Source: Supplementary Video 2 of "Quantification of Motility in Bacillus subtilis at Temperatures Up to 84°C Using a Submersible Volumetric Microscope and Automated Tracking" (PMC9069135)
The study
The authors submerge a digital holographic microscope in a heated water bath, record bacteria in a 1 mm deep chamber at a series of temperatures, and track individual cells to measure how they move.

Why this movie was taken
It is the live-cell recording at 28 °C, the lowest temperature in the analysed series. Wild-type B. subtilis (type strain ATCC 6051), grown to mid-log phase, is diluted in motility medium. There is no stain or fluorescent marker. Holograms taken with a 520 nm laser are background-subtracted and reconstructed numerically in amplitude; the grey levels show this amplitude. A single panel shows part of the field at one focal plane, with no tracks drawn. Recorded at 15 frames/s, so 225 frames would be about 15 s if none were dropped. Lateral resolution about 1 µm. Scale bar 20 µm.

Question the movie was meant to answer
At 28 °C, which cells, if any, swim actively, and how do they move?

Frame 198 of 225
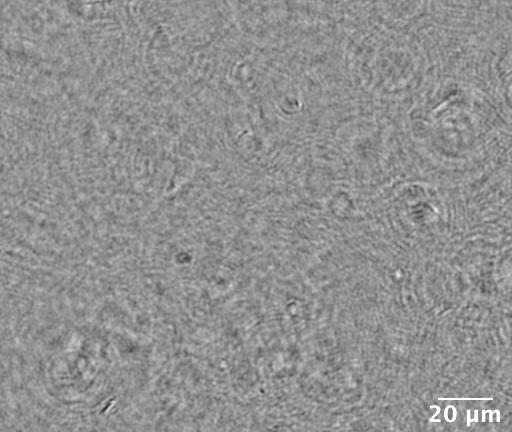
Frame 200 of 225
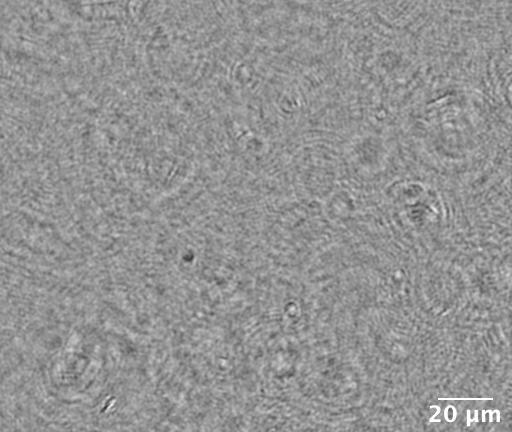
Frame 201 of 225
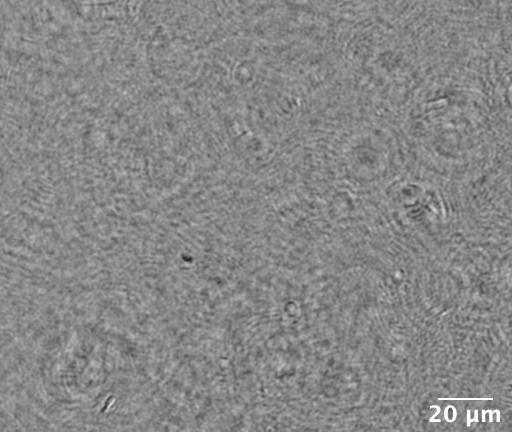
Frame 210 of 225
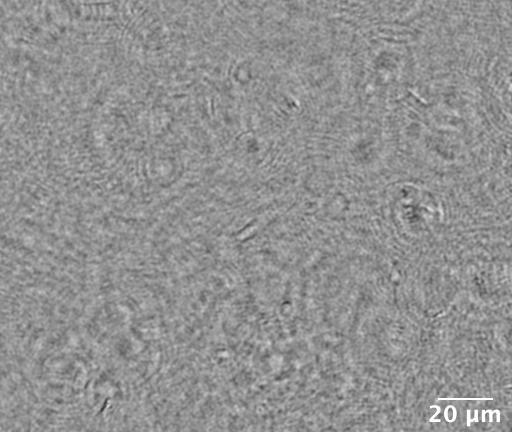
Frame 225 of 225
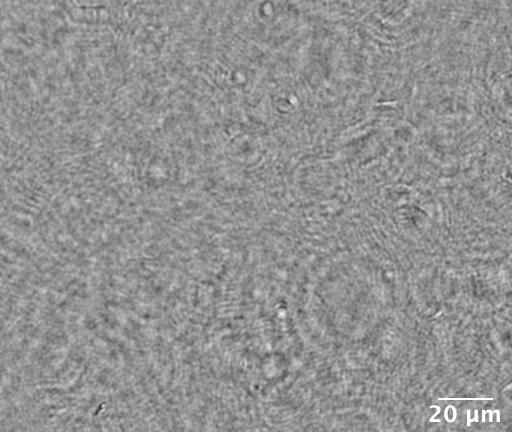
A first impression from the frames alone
One cell stalls, reorients and leaves at more than twice its earlier projected speed, perhaps by turning from a mainly axial run into the image plane. Seen: the cell rises at about 20 µm/s as a diffuse dark pattern that contracts to a compact core. It nearly stalls for a few tenths of a second, then leaves near 50 µm/s with rod-like streaks lying along its path, in both showings. Inference: a rod pointing steeply along the optical axis would give a compact core, and one lying in the plane would give streaks. If its true speed were near 50 µm/s throughout, a 20 µm/s projection would need about 46 µm/s along depth, which the strong early defocus makes plausible. The apparent acceleration would then be a turn of the run axis with no change in motor output. The alternative, a real speed gain after the flagellar bundle re-forms, would be more surprising. At 28 °C, 50 µm/s is fast for a B. subtilis run.

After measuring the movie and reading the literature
Swimmer's apparent speed-up is a turn in depth
One swimming bacterium that seems to stall and then leave more than twice as fast was first swimming mostly along the line of sight and then turned by about 50 degrees, so its measured three-dimensional speed did not rise; the apparent 50 micrometres per second is also probably at least two-fold too high because of how the movie was assembled.

In the 28 °C movie one swimming cell appears to rise slowly, stall, and leave at more than twice the speed. This report concerns that one cell (1 of 1). The raw holograms, which would settle it, could not be reconstructed here, and no flagella are visible, so the cause of the turn is untested.

The projected speed-up is real: 1.39 µm per displayed frame before and 3.38 after, ratio 2.44. Did the cell swim faster?

The movie helps to answer. Its halves are two focal planes of one recording: refocusing the first by 14 µm makes it match the second. The match is equally good at offsets of 112 and 113 frames throughout, so the halves interleave by half a step, though the legend calls it a single plane.

Refocusing each frame gives depth. Simulated rods in real background come back within about 3 µm at 24 µm or more from focus, but depth is lost within about 12 µm. The cell approaches the first plane from about 96 to 15 µm, crosses both planes and recedes; the plane difference flips from -13.7 to +15.0 µm. Its path is tilted 72° out of the image plane before and 37° after, a 49° turn. 3D speed is 4.60±0.10 then 4.21±0.18 µm per frame, ratio 0.92 (0.84-1.01). Keeping every frame and scoring both planes jointly gives 0.94 (0.86-1.01), and a departure at constant depth fits worse. Refocused streaks lie along the path, as for a rod swimming lengthwise.

Against this: single-frame depths read zero in 7 of 8 readings at frames 93-96.5, where the joint path puts the cell 15-21 µm beyond plane 1, and only 2 of 6 static patches gave a steady depth. None of this restores a two-fold gain.

The stall is mostly projection. Depth keeps changing at about 3 µm per frame over frames 84-92, with 3D speed perhaps a quarter to a third lower; a short full pause is not excluded.

The 50 µm/s assumes 15 displayed frames per second. Interleaving and a 15 fps camera imply at least 2/15 s per frame, hence about 25 µm/s at most in projection and 32-34 in 3D. That is inference; a Brownian check agrees for one cell and not for another. The paper's 28 °C range is 3-32 µm/s in projection.

The first reader's suggestion of a turn into the image plane is supported for this cell. It is ordinary biology. That projection hides axial motion is established (Taute 2015) and acknowledged in the source paper. Other movies could not test it.

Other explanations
(a) Real speed gain after the flagellar bundle re-forms: about 5%. For: projected speed rises 2.4-fold. Against: the reader's own refutation test fails, since depth changes by about 80 µm during the rise; 3D ratio upper bound 1.01, or 1.18 if depth were overestimated by a third. Relative to the slower frames 84-92 the cell does speed up again, by about 1.2 to 1.5-fold.
(b) Streak is a side lobe and departure speed is overstated: about 2%. Against: at refocus the bands merge to one streak along the path, and both planes give the same track.
(c) Two different cells, one fading as another leaves: about 5%. For: signal is weak at frames 87-92 and depth is unresolved there. Against: position and depth join smoothly in both planes.
(d) 50 µm/s as a true, unusually fast run: unlikely. It assumes 1/15 s per displayed frame; the half-step interleave plus the 15 fps cap imply at least twice that. Brownian check: one slow cell spreads 0.020-0.025 µm²/frame; with the paper's 0.13±0.07 µm²/s at 28 °C that gives 0.15-0.19 s per frame, but a second cell gave 0.06-0.10 µm²/frame, so this is weak.

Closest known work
Nearest: PMC4659942 (Taute 2015; passages opened). It states that a bacterium moving perpendicular to the plane cannot be told from a stationary one and that a right-angle turn can appear as any angle in projection, and recovers B. subtilis run-tumble motility in 3D. Same: the projection effect. Differs: not this cell; the passages read give no worked false speed-up. Its E. coli mean turn is 57°, near the 49° here. Left as new: one worked example, and the two-plane make-up of this video.
PMC9069135 (source; opened): acknowledges 2D projection error.
PMC12423643 (passages opened): 3D holographic tracking near surfaces, other species.
PMC6759568, PMC11051601: abstracts only in searches, not opened; holographic 3D bacterial tracking is established.

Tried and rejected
Frame 113 as a blend from resampling 250 to 225 frames: not supported. First depth metric (darkest or brightest spot) locked onto rims on departure; replaced. Single-frame depth near focus (frames 84-96.5) is unusable; replaced by a joint two-plane path. Brownian motion as a clock: two cells disagree. Population comparison of 2D and 3D speeds: tracker missed the known swimmer in the second half. Static-patch depth control: clean in only 2 of 6. Matching the event to Fig. 6A: inconclusive.

